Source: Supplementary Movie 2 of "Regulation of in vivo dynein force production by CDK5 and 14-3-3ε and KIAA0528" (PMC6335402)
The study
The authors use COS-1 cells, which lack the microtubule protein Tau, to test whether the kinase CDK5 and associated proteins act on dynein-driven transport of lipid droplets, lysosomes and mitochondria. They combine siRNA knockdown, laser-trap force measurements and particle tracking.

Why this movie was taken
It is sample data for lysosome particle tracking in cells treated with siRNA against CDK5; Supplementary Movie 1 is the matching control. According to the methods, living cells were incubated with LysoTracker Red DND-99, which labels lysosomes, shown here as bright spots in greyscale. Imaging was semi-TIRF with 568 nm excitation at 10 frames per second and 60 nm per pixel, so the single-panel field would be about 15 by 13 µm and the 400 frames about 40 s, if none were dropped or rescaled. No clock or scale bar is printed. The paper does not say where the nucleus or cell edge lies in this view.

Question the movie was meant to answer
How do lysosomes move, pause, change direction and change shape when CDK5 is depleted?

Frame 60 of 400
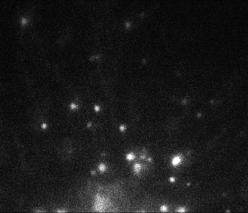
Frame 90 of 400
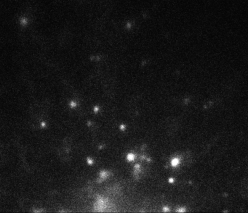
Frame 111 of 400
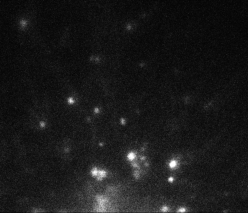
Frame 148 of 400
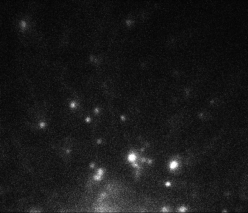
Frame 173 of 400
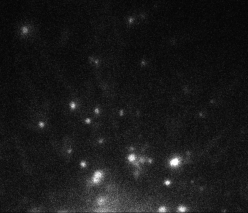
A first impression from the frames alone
A lysosome is pulled outward, releases a faint runner, and returns to its starting place. Seen: the bright lysosome shifts about 0.4 µm outward by roughly frames 111-115. A faint spot is outward of it at frame 126, after emerging at over 1 µm/s (note 6). The bright one then moves back by frame 148 and stays within about 0.1 µm of its original site for the rest of the movie. The notes record the outward step and the departing runner but do not link them to the return. Inference: the motor-driven runner may have been attached to the larger lysosome and dragged it against an elastic tether, which recoiled when the link broke. That would be a visible readout of a motor pulling a load shared by two organelles. One event only; a chance overlap followed by an independent dynein step would look the same.

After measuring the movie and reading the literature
Lysosome reverses as its small passenger departs
In one event in one cell, a larger lysosome creeping outward turned round and went back to its old place within about 0.2 seconds of a small one parting from it, roughly eight seconds after a small one had run up to it.

This is one event in one cell. It cannot show cause: contact, motors and microtubules are unlabelled, and the same pattern followed 1 of 12 candidate separations, none of 9 in the control movie.

The observation itself is sound. A large lysosome stepped out about 100 nm at frames 88-90, crept on at 0.24 um/s, and reached almost half a micrometre from its old place. It turned at frame 118.6, range 118.1-119.1. A faint spot is separable from frame 121 and runs on in nearly the same direction at 1.18 um/s. The large one returned to within tens of nanometres of where it began.

An earlier half makes the link more likely. At frame 35 a small lysosome leaves another and reaches the large one by about frame 43, at 1.48 um/s. A side lobe is visible to about frame 85. The large lysosome's image stays too wide until 119 even when compared at equal brightness, and ten later windows show no such excess. That one visitor stayed for nearly eight seconds is inferred: it is not resolved for the last three seconds, the leaver is dimmer, and total brightness shows no usable drop. Width steps of other dates also occur in two other lysosomes.

Release as the cause of return is less secure. The large lysosome was slowing for about 0.7 s before it turned. If the passenger left from its docked spacing, separation was at frame 120.4, after the turn; if from full overlap, at 118.8, together with it. Its own reversal may therefore have shed the passenger. Elastic recoil fits poorly: return speed rose from 148 to 482 nm/s over about a second, where a spring in a viscous cell should start fastest. Return to the same place still favours some anchor. Motor-driven return is an inference.

Chance remains. The calculated coincidence is 0.5% for this departure but 11% over all twelve candidates. Another lysosome moved outward at the same time and stopped, so local movement is a lesser rival; no field-wide focus change was found.

The source paper pools eccentricity, pauses, run lengths and directions, and does not describe such a pair. The nearest opened paper makes endosomes recoil from an artificial tether. What is left as new is a single example of a lysosome reversing as a small one parts from it. Two-colour, faster imaging of many separations would decide the order.

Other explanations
1. Release lets a stretched elastic tether recoil (about 10%, inside the 25%). For: return to within tens of nm and staying; slow final phase. Against: overdamped recoil is fastest at release, but speed rose from 148 to 482 nm/s over about 1.2 s; delayed exponential AIC 287 versus two-phase ramp 259. It does beat a single constant-speed ramp (335), so simple constant-speed return is rejected too.
2. A reversed on its own and the passenger carried on (about 35%). For: A slowed from 273 to 139 nm/s before turning; turn at 118.6 versus separation at docked spacing at 120.4. Against: if the pair started overlapped, the two times coincide (118.8).
3. Chance overlap (about 25%). For: lobe lost after frame 90; the calculated chance is 0.5% for this one departure but 11% over all 12 candidate departures in both movies, and the event was picked after viewing. Against: A's image stays wide to 119; no runner comes in from the outward side.
4. Local bending or flow of microtubules or cytoplasm (about 10%). For: D moved outward in frames 104-116 and the spot near (89,120) crept outward and brightened from about 120. Against: neither returned with A; B, 25 px away, stayed.
5. Budding or fission from A (about 5%). For: dimmer leaver. Against: an arrival is seen; no clear tubule.
6. Artefact (under 3%): no repeated frames, no field drift, no field-wide focus or brightness event at 120.

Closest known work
Nearest opened: PMC4674899. Axonal endosomes pull against a laser-induced elastic tether and recoil along the microtubule when motors detach. Same: outward excursion, then return along the track. Differs: artificial tether, no second organelle, spring-like recoil; here the return speeds up. Left as new: one example of a lysosome's reversal coinciding with parting from a small lysosome.
PMC8774281 (opened, passages): co-movement of lysosomes with nanoparticle aggregates, and mention of lysosome-autolysosome pairs in kiss-and-run. No separation-linked reversal in the passages read.
Abstracts only: PMC8186482 (tethering and kiss-and-run of late endocytic organelles); PMC6890474 (RNA granules hitchhike on lysosomes); PMC10662051 (reversals from opposing motors without regulators; fits rival 2); PMC8316374 (SNX19 ties endolysosomes to ER; a possible anchor).

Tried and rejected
Exponential recoil and single constant-speed return: both fit worse than a two-phase ramp. Two-spot fits after about frame 90: second component fell on the diffuse halo, as in frames 150-400, so unused. Aperture intensity: no usable drop at departure (5317 before, 5458 after; swings to 6331), a negative result for passenger loss. Automatic separations and reversals find the event but include crossings. Field-wide brightness event at 120 looked for, not found. My earlier statement that other lysosomes show no such width step was too strong: L and D show steps, with lower R2.

